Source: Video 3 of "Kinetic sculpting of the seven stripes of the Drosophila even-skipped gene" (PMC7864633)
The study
The authors film transcription of the developmental gene even-skipped (eve) in living Drosophila melanogaster embryos, nucleus by nucleus, to ask how transcriptional bursting varies over time and space.

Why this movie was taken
It is one of 11 datasets used for measurement, each covering part of the embryo along its anterior-posterior axis. Embryos carry one paternal copy of a BAC with the eve regulatory DNA, its coding region replaced by 24 MS2 stem loops and the yellow gene. The mother supplies histone-RFP (red, nuclei) and MCP-GFP (green), which binds the MS2 loops in RNA, so nascent transcripts at the transgene can appear as green spots; diffuse green is unbound MCP-GFP. No other treatment. Single panel, two colours merged; each frame is a maximum projection of a 21-plane confocal stack (0.5 µm steps, 63x), one stack every 16.8 s. The printed clock gives minutes of nuclear cycle 14 (nc14), from 0.00 to 49.01. Scale bar 10 µm; field about 203 x 51 µm. Which end is anterior is not labelled.

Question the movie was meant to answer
When and where is the eve reporter transcribed during nc14, and how does activity in individual nuclei change over time?

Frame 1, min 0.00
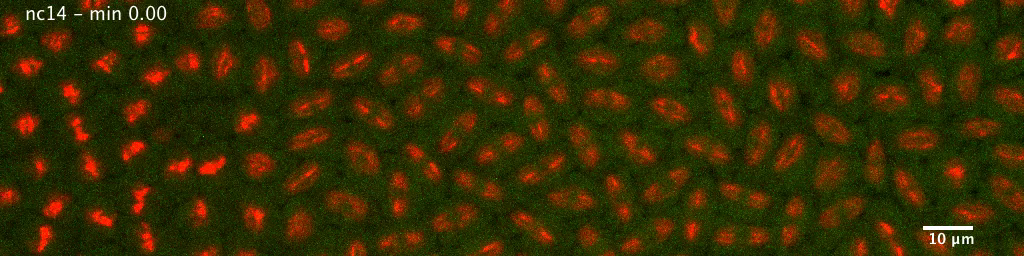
The embryo is a syncytium at the close of the thirteenth nuclear division: thousands of nuclei share one cytoplasm beneath the surface, and membranes will partition them into cells only during nc14. In other work, maternal gradients and gap proteins act through separate eve enhancers in this cycle, refining broad expression into seven stripes. Here the paternal BAC makes that readable: polymerases on the transgene extend MS2-tagged RNA, MCP-GFP binds it, and a nuclear spot brightens roughly with the number of nascent transcripts. Spot fluctuations over time should therefore expose bursting, nucleus by nucleus.

For now the chromosomes are still segregating, and not in unison. Near one end of the field histone-RFP forms compact, irregular plates, so those nuclei are near metaphase. Across the rest it fills ovals, probably the spindle region, that hold two brighter bars, the sister chromatid sets parting in anaphase. The pairs lie farthest apart around the middle of the field, so division is most advanced there and lags most at the metaphase end, as expected of a mitotic wave. A patch at the lagging end holds few surface nuclei, perhaps because some sank inward.

No convincing transcription spot is visible, as expected when condensed chromatin has shut polymerases off. The close-up's tiny bright point lies away from any nucleus and is probably noise. MCP-GFP remains diffuse, ready for new RNA.

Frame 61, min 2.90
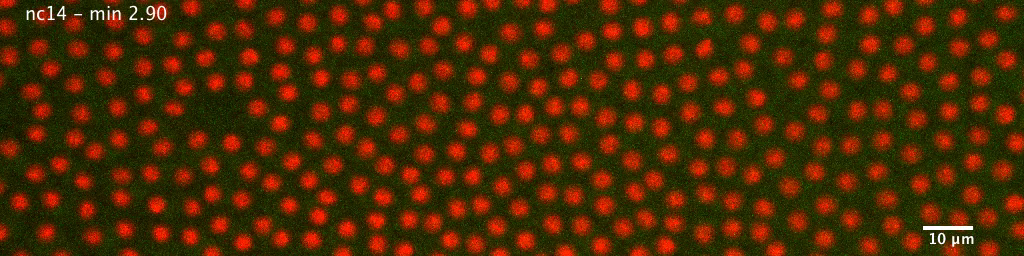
The syncytium finishes its thirteenth division and enters nc14 interphase, roughly doubling the nuclei at the surface. The end that was near metaphase forms paired anaphase bars by 0.29 min, confirming its lag. Daughters then round into small, dense masses first in the middle of the field, next toward the opposite end, and last at the lagging end, by about 2.3 min. Falling Cdk1 activity, spreading through the shared cytoplasm, probably drives this.

By 2.90 min, histone-RFP fills larger, softer-edged discs as chromatin decondenses and nuclei regrow. Their spacing has become regular, probably through repulsion between microtubule asters, though the sparse patch persists, smaller.

No convincing MS2 spot appears yet; reopening chromatin, reassembling polymerase complexes and transcribing enough loops all take time.

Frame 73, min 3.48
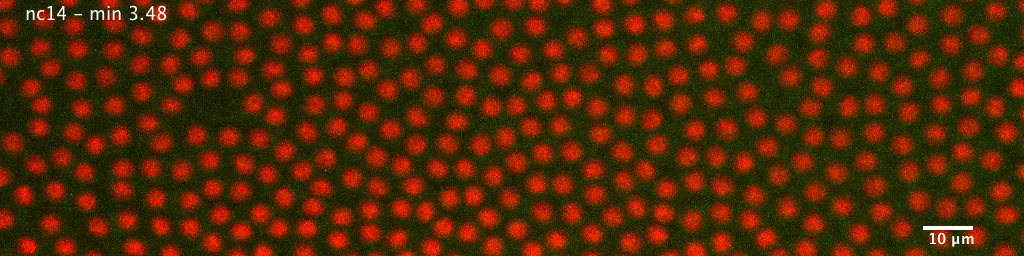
The young nuclei keep rebuilding for interphase: their chromatin loosens and they swell. Over about 35 s, histone-RFP spreads into slightly wider discs and dims in most of them, as expected when a similar amount of histone fills a larger volume. Nuclear import of proteins through re-formed pores probably drives this growth. Many nuclei at the late-dividing end are still smaller and brighter, so the mitotic delay carries over into interphase.

The nuclear layer also shifts. Along the axis, nuclei at the early-finishing end move about 2 µm toward the late end, those in the middle somewhat less, and those at the late end hardly at all or slightly the opposite way. All regions also move about 1–1.5 µm sideways together, which could be stage drift, but drift cannot explain the unequal axial part. That part probably reflects flow of the shared cytoplasm and cortex, which in other work carries nuclei back after a mitotic wave. The sparse patch persists.

No nucleus holds a convincing, lasting MS2 spot, so eve reporter output remains undetectable; initiation below the detection limit cannot be excluded.

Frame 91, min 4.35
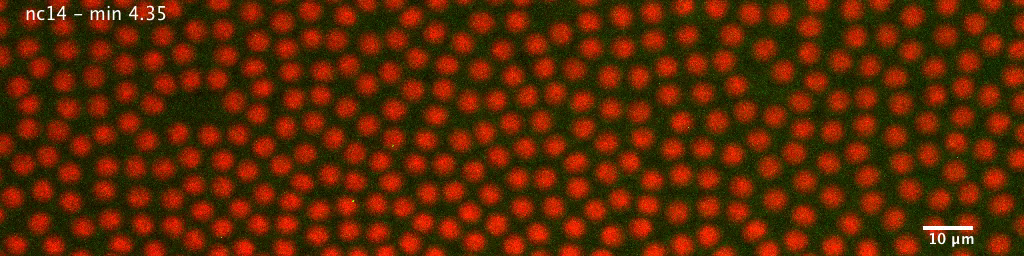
The first eve reporter loci are beginning to fire. The earliest is brief: one nucleus at the late-dividing end holds a weak MCP-GFP spot at 3.77 and 4.06 min that moves with it and has nearly faded by 4.35, probably a small burst of a few polymerases. By then two other nuclei, somewhat nearer the late-dividing end than the middle, each carry one compact spot that was absent at 4.06 min. Several polymerases may have entered each gene in a first burst and now carry enough MS2 loops to rise above background. One spot per nucleus fits the single paternal transgene, but persistence must confirm both. Their neighbours remain dark, suggesting that activation is probabilistic between nuclei, though so few loci reveal no stripe pattern.

Nuclei also keep swelling, by roughly a tenth in diameter, as chromatin opens further, which should help regulators and polymerase reach DNA.

The cytoplasmic flow has spread. Nuclei at the late end, nearly still along the axis before, now move about 2.5–3.5 µm outward, those around the spots about 4 µm in the same direction, and those at the early end only about 1.5 µm, more slowly than before. This strengthens the idea of a flow travelling behind the mitotic wave. The sparse patch moves along with it, little changed.

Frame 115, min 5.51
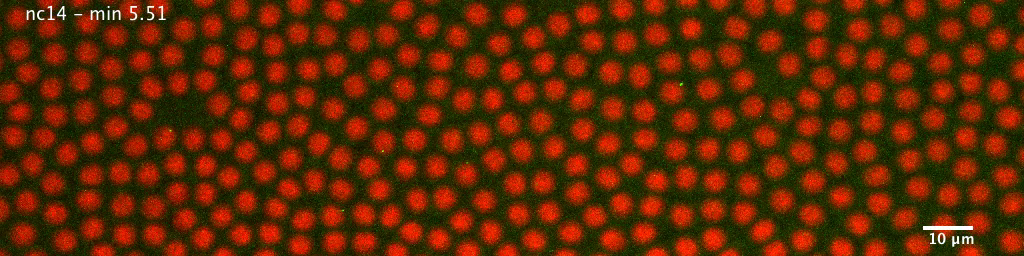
The first eve loci are now confirmed as active. Both early MS2 spots persist through every stack to 5.51 min and travel with their nuclei, so noise is unlikely. Neither brightens steadily, so each gene probably carries only a modest, fluctuating load of polymerases. A third locus, toward the early-dividing side of the middle, appears at 4.93 min and becomes the brightest by 5.51 min, as expected if initiation outpaces transcript release. Fainter candidates appear elsewhere at 5.51 min, including one beside the sparse patch, but need to persist. Most nuclei remain silent, so onset looks scattered rather than striped, perhaps because each locus must complete slow random steps before its first burst.

The nuclei still enlarge slightly, while the flow loses momentum. Late-end nuclei slow after moving about 2.5 µm outward, those around the first two spots stop and begin reversing, and those near the third already move back about 1 µm. This resembles damped viscoelastic recoil of cytoplasm and cortex.

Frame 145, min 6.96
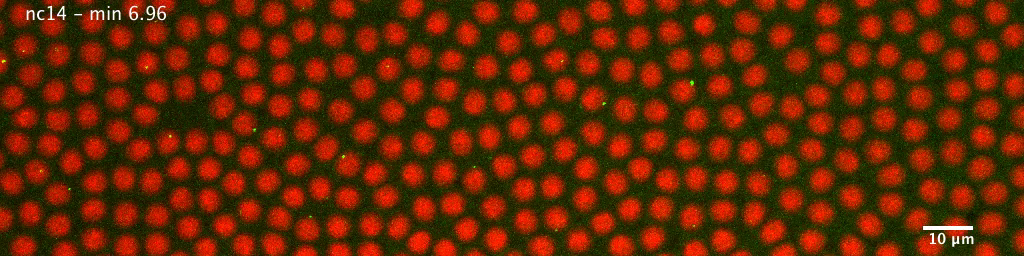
More eve loci start to fire, and regional regulation begins to show. About 15 nuclei now hold an MS2 spot. The locus beside the sparse patch is confirmed by its persistence in every stack, and several loci recruited from about 6.1 min onward also persist. The bright third locus strengthens further, as expected if polymerases keep initiating faster than transcripts are released. Other loci stay faint, and one early spot near the middle fades, perhaps because its burst ended.

Most active nuclei lie in the late-dividing half and middle, whereas roughly the last third toward the early-dividing end has no convincing spot. Onset therefore does not simply follow the order of mitotic exit. Local activators and repressors probably set each region's chance of firing, although no stripe is resolved.

The recoil has spread: early-end nuclei now move about 2–3 µm back outward and those around the third locus about 2 µm, while late-end nuclei barely move along the axis. Nuclear swelling is now slight.

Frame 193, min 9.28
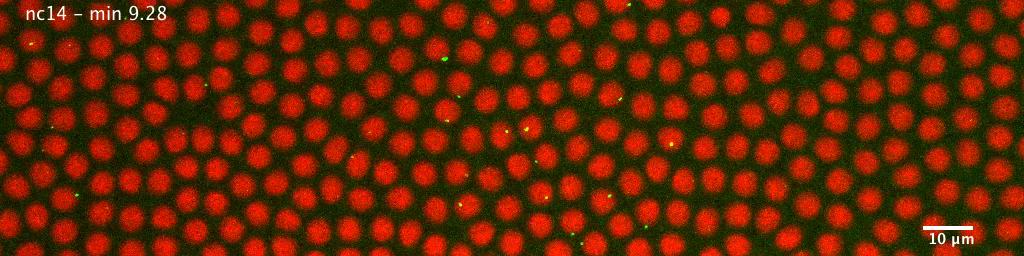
The eve reporter's activity now concentrates in the middle of the field, as loci there start firing faster than others fall silent. Roughly 20 nuclei hold an MS2 spot at 9.28 min. More than half lie in a band about 45 µm wide, several spanning nuclei across, with silent nuclei interspersed. Most bright loci there were recruited between 7.3 and 8.4 min and persist, including two neighbouring nuclei. Such a broad, patchy domain probably reflects early regulatory inputs not yet sharpened into stripes.

Bursts also end. The bright third locus dips at 7.54 min but stays strong until 8.41, then drops below detection by 9.28. So quick a fall suggests that initiation had already stopped and the last convoy of polymerases then finished and released its RNA together. Several late-end loci fade too, though a few persist. The early-end third remains essentially silent; its one faint point, at 9.28 min, is unconfirmed.

The recoil now includes late-end nuclei: all regions move toward the early end, by about 1.5–3.5 µm, and early-end nuclei move more slowly than before. The nuclear layer also spreads: neighbours separate from about 5.7 to 6.0 µm, continuing a spread from 5.3 µm at 4.35 min, as rows on opposite sides of the field drift apart across the axis. Relaxation of the crowded cortex after mitosis could do this.

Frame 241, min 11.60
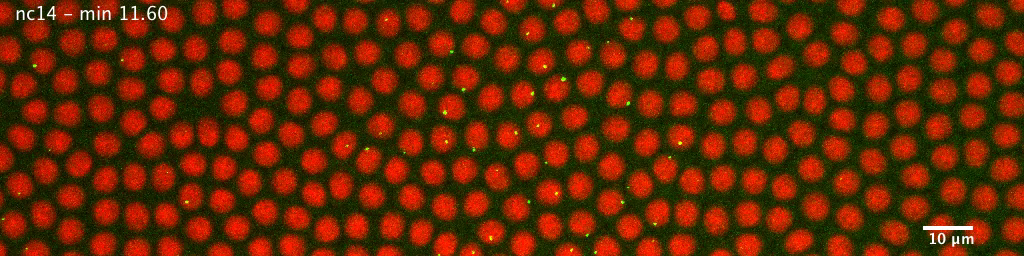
The eve reporter's central domain fills in, as recruitment of loci outpaces burst endings. Roughly 40 nuclei carry an MS2 spot at 11.60 min, up from about 20, and some two thirds lie in a central band slightly under 50 µm wide. New loci also fire on its late-dividing flank, so the domain is denser but not yet a sharp stripe. Activators probably raise each locus's chance of firing there.

Individual genes pulse within this rise. On that flank, one locus weakens by 9.57 min, then rebrightens from 10.44 min and persists, which suggests renewed initiation. A nearby nucleus brightens until about 10.4 min, then fades, while another switches on at 10.73 min and strengthens. Such desynchrony between nuclei sharing similar inputs points to local, probably stochastic promoter switching.

The early-end third stays silent. Its lone earlier point did not persist and was probably noise. The recoil is waning: nuclei move only about 0.5–2 µm further toward the early end.

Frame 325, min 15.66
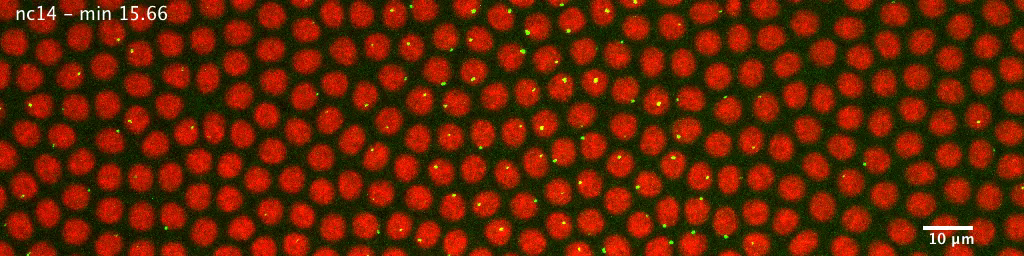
The eve domain broadens as well as filling in, because more nuclei start firing than stop. Roughly 90 nuclei carry MS2 spots at 15.66 min, about twice as many as before, most of them within a central zone now about 75 µm wide. Its edge facing the early-dividing end has advanced by one or two nuclear rows, while nuclei shifted only about 1–1.5 µm, so new loci were recruited rather than carried there. Late-end nuclei also gain spots, but those between them and the centre remain mostly silent, perhaps an early regional difference.

The early-end third is no longer silent: one locus there fires from 14.50 min and stays lit, and by 15.66 about four others have joined it, two of them already present for at least two stacks.

Individual promoters still act independently. In the centre, one nucleus fires at 12.18 min, peaks near 13.63 and is dark by 15.66; an adjacent nucleus strengthens until about 14.21 min and stays on, while another lights up only at 15.66. Sustained spots probably need repeated initiation.

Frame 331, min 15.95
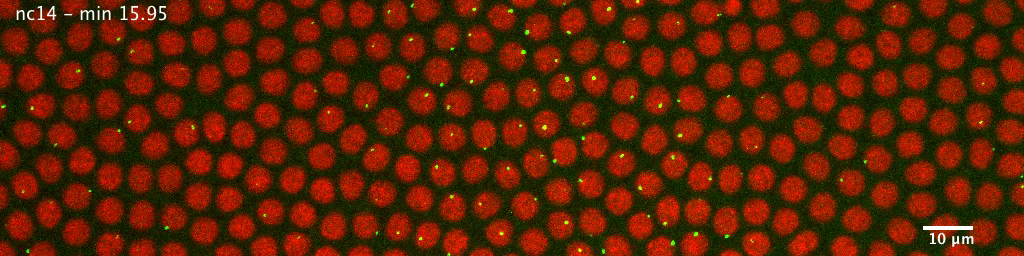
The eve reporter's pattern holds steady over these 17 s, as the lifetime of nascent RNA predicts. In other work, a polymerase needs a couple of minutes to cross an eve-MS2 reporter, so each MS2 spot sums roughly that much recent initiation and should change only modestly between stacks. In the central domain and on its late-dividing flank, nearly every locus active at 15.66 min remains lit at 15.95, while silent neighbours stay dark. Two weak loci on that flank fade further, perhaps because polymerases are finishing without replacement, but a small axial shift or noise could do the same.

One spot there now looks double-lobed. Replicated sister copies of the transgene could separate this way, though motion during the stack is an alternative.

In the early-end third, the earliest locus and the others lit at 15.66 min all persist, supporting real activity; one of them brightens clearly, and a new spot in a previously dark nucleus awaits confirmation. The nuclei barely move, so the recoil appears nearly spent.

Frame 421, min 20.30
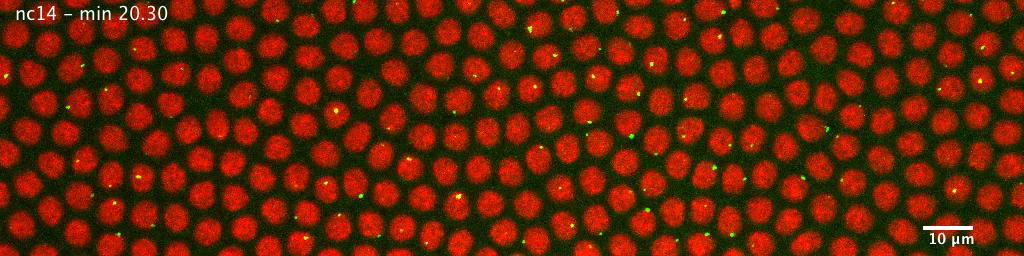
The eve reporter's broad central domain begins to break up, as loci in its core fall silent faster than they are replaced. Between 15.95 and 20.30 min, MS2 spots there drop by perhaps 40%, most clearly on its late-dividing side, while new loci fire along its early-dividing flank. Nuclei in the close-up shift only about 1–2 µm, so the pattern changes mainly because genes switch state. Strengthening repressors, probably gap proteins, could be lowering firing probability in future interstripes, though no clean stripe is resolved.

The previously quiet region between the centre and the late end now gains a small cluster. One weak locus brightens by 17.40 min and stays strong; a neighbour switches on by 17.98 and another by 19.43. Nearby, one locus peaks around 17.40–18.85 min, then nearly fades, so firing stays unsynchronised even where activity rises.

At the early end, active loci rise from about 6 to 13. Most of the newcomers switch on between 16.2 and 17.7 min and persist, so this region's lateness was a delay rather than permanent silence.

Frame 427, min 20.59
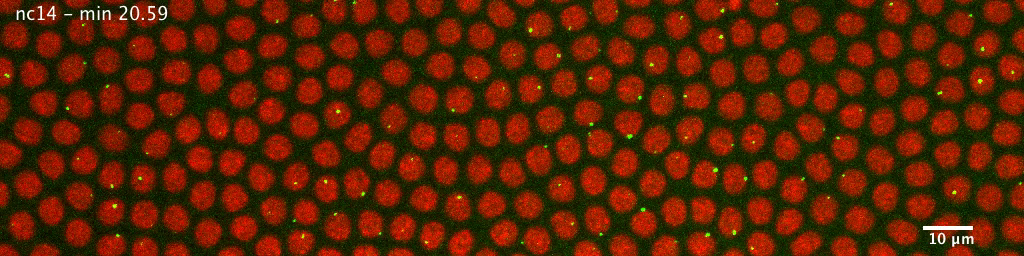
The eve reporter's pattern is essentially unchanged over these 17 s: most loci firing at 20.30 min are still lit at 20.59, and most silent nuclei stay dark. The break-up of the central domain is therefore a gradual shift in firing over minutes, and this interval alone neither advances nor reverses it.

Individual loci still differ. Near the middle of the field, one nucleus's elongated, double-lobed MS2 spot weakens to a faint point and a faint locus next to it almost disappears, while the strongest locus nearby shrinks but stays bright. Polymerases may be releasing RNA faster than new ones load, although noise could explain single-stack drops. Other spots within a few nuclei hold steady, so a general loss of MCP-GFP signal is unlikely.

Histone-RFP dims in almost all nuclei together, without a matching change in nuclear size, so this is probably an imaging fluctuation rather than chromatin remodelling.

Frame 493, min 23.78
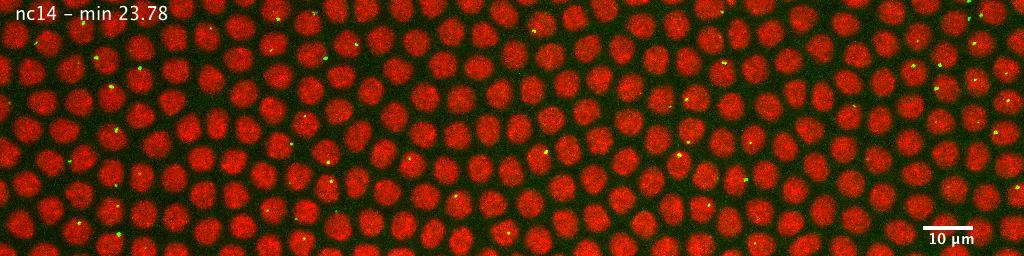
The eve reporter is resolving from a broad domain into stripe-like bands, as its core falls silent while the flanks keep firing. By 23.78 min, MS2 spots cluster at the late-dividing end, between that end and the centre, between the centre and the early-dividing end, and at the early end. Neighbouring bands lie about 40–50 µm apart, except across the centre, where a roughly 80 µm gap holds only a few loci, perhaps a weak stripe. Nuclei barely move, so promoter states change, probably under local gap-protein repression.

Activity at the early end is redistributed rather than simply increased: across that quarter of the field about 14 loci fire at both times, but those on the side facing the centre mostly go dark while the outermost 25 µm doubles, from about five to ten. In the close-up, four clear spots become about eight, mostly recruited from 22.04–22.62 min, while the brightest locus dims. Beside it, one locus weakens, disappears by 22.04, then returns from 22.62 and strengthens, suggesting a second burst, although temporary movement out of the imaged depth is possible. Even a forming stripe is therefore sustained by unsynchronised promoters.

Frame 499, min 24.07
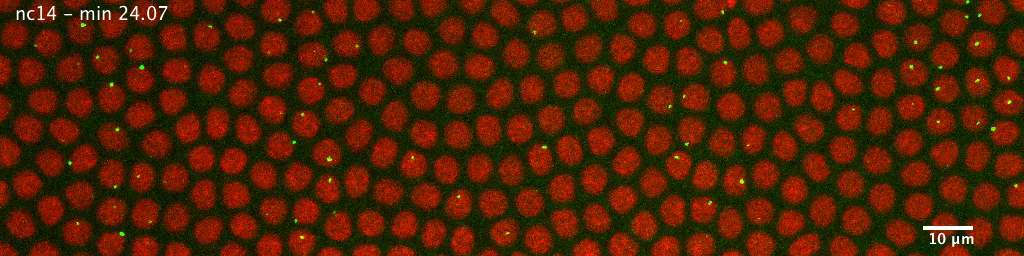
The eve reporter's stripe-like pattern holds over these 17 s. Nearly every locus lit at 23.78 min in the inner bands and at the two ends still carries an MS2 spot at 24.07, and the broad central gap stays mostly dark. In the close-up of that gap, about a dozen and a half nuclei remain silent while one locus keeps firing, its spot about as bright as before. This isolated activity suggests that local repression lowers the chance of firing without fully closing every promoter, or that polymerases from an earlier burst are still finishing.

The active locus shifts by roughly 1 µm within its nucleus and its spot stretches sideways, probably through chromatin movement or slight nuclear rotation; separating sister copies are possible, but one stack cannot show this.

Histone-RFP again dims in all nuclei together without a size change while MS2 spots stay bright, so this is probably an imaging fluctuation, not chromatin remodelling.

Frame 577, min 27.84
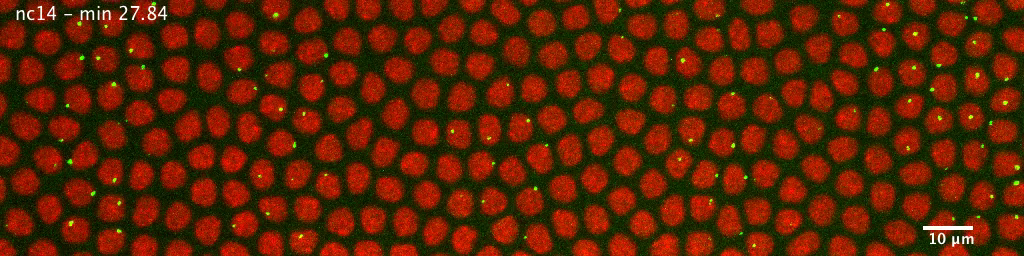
The eve reporter now adds a fifth band, as promoters in the mostly silent central gap start firing. From about 26.39 min, and mainly by 27.26, about seven loci switch on there almost together, and they persist to 27.84. They lie roughly midway between the inner bands, about 40 µm from each, the spacing of the others. Several of the gap's earlier loci go dark by about 25.5 min, but two nuclei on its early-dividing side keep firing throughout and join the new band, one strengthening. The earlier reading of the gap as a repressed interstripe therefore looks too broad: it probably contained a weak stripe that has now been reactivated, with repressed flanks.

One inner band also retreats from the centre by about a nuclear row, although its nuclei barely move. In the close-up on that side, a bright locus holds until 25.81 min, weakens by 26.39, nearly vanishes by 27.26 and is gone at 27.84, consistent with polymerases running off after initiation stops. An adjacent locus stays strong throughout, so signal loss is unlikely. Recruitment elsewhere is broad: the early-end band grows from about 17 active loci to nearly 30. Local repressors and activators probably reposition the bands by changing which promoters burst.

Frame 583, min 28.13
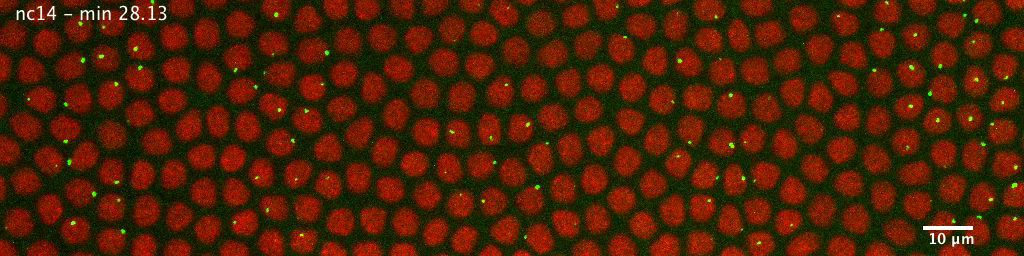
The newly formed central eve band holds over these 17 s. In the close-up, all eight loci lit at 27.84 min keep their MS2 spots at 28.13, including the faintest, which argues that the recent recruitment was real rather than noise. Two spots on the side toward the late-dividing end look somewhat larger, and a faint point appears in a previously dark nucleus on the opposite side. Polymerases may still be loading onto these genes, but one stack cannot separate that from flicker. The two inner bands and both ends also keep nearly all their active loci.

Several spots, including a few in the close-up, sit at or just beyond the edge of the histone-RFP disc. These loci probably lie at the nuclear periphery, with slight movement between the two colours' acquisition or a tilted nucleus seen in projection as alternatives.

Histone-RFP dims in all nuclei together without a size change, again probably an imaging fluctuation.

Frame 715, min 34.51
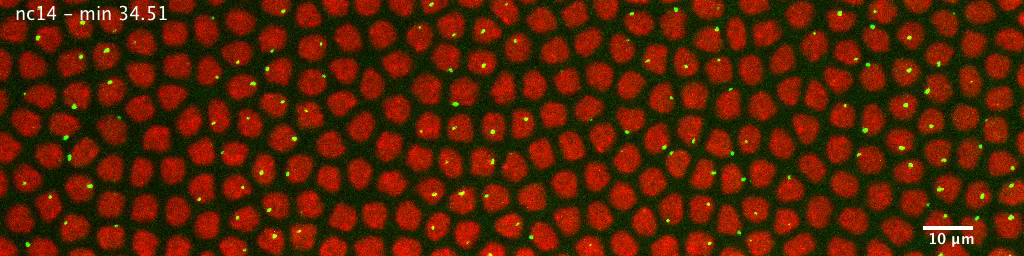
The eve reporter consolidates its fifth band: active nuclei in the central band rise from about a dozen to just over 20 as neighbouring promoters join. Recruitment is strongest along its flank facing the late-dividing end, where nuclei that were dark at 28.13 min switch on one after another (by 30.16, then 32.19) and mostly strengthen. The flanking inner bands also gain loci, while the regions between bands stay mostly dark, so all five now read as stripes about 35–45 µm apart. Activators probably keep the chance of firing high inside each stripe, while local repressors hold the interstripes down.

This one-sided recruitment moves the pattern: the central stripe's midpoint shifts about 6 µm, one nuclear row, toward the late-dividing end, and the stripes beside it and at the early end follow by roughly 3–6 µm, while nuclei move less than 1 µm along the axis.

Within the stripe, genes still pulse. One locus nearly vanishes at 33.35 min and returns at 34.51; another dims at 31.32–32.19, then rebrightens; a third stays bright until 33.35 and weakens by 34.51. Because adjacent loci stay bright meanwhile, renewed initiation probably explains the recoveries, although movement in depth could contribute. The stripe thus persists through overlapping, unsynchronised bursts, not steady transcription from every nucleus.

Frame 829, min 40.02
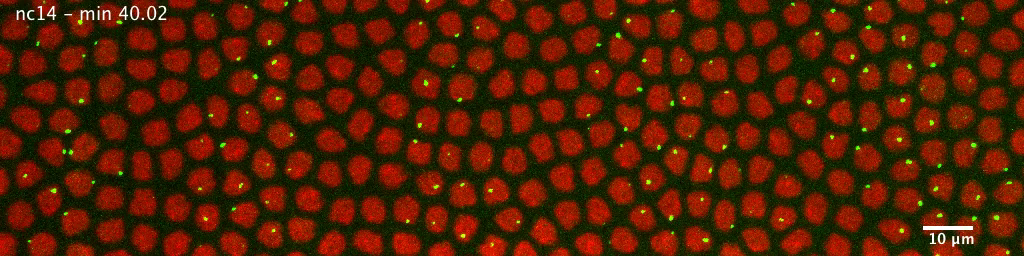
The inner three eve stripes keep moving toward the late-dividing end, by about 2–5 µm or up to nearly one nuclear row, as promoters switch off on one flank and on along the other. Nuclei shift only about 1 µm, so the stripes travel mainly by changing which nuclei transcribe. In other work, gap-protein domains and eve stripes shift from posterior to anterior during nc14 (PMC5633203), and moving repressor boundaries probably drive this shift too. The field itself does not label its axis, but the study's companion animations place these five bands as stripes 3 to 7, with the late-dividing end anterior and the central band stripe 5, so the direction agrees.

The central stripe shows this turnover. On its retreating flank, one bright locus fades from 37.12 min and is gone by 37.99; a neighbour stays bright until 38.86, then nearly vanishes by 40.02. On the advancing flank, a dark nucleus begins firing at 35.38 min and strengthens, while another switches on by 38.86. Bursting still interrupts the trend: one retreating-flank locus almost disappears by 38.86, then returns at 40.02. Active loci peak at about 25 near 37 min and fall to about 17, so losses now exceed gains and the stripe narrows.

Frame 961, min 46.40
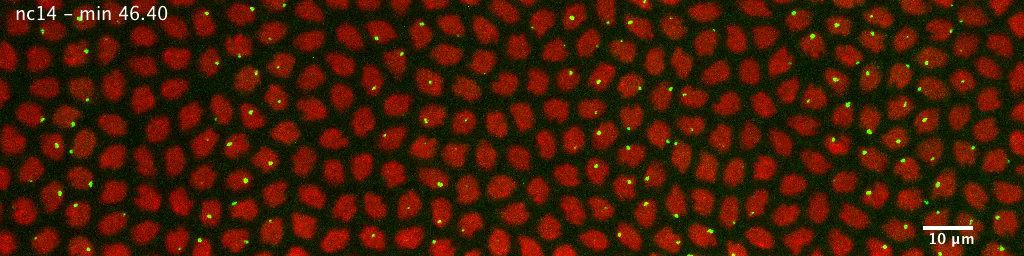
The central eve stripe keeps moving toward the late-dividing end, as promoters on its retreating flank shut down and others fire beyond its opposite edge, while its core keeps transcribing. Its midpoint shifts about 5 µm although nuclei move about 0.5 µm the other way. It does not narrow further here: active loci rise to about 20 near 43 min and return to about 16, spread over a slightly wider, sparser band. On the retreating flank, two bright loci hold to 40.89 min, weaken by 42.05 and are gone at 43.21. A third stays bright until about 44.7 and is nearly undetectable by 46.40. Shutdown is not one-way: several neighbours fire weak, brief bursts, mostly between 40.89 and 44.08 min, before going dark again, and one has a faint spot again at 46.40. Repression probably makes bursts rarer or shorter there rather than locking each promoter at once. Three core loci remain lit in every stack, and a few nuclei beyond the opposite flank gain spots. All five stripes persist.

The nuclei also change shape: rounded at 40.02 min, many become narrower, angular and notched, especially from 44.08. This probably reflects the nuclear-envelope wrinkling and apical-basal elongation known in late cellularization, though tissue forces before gastrulation could contribute.

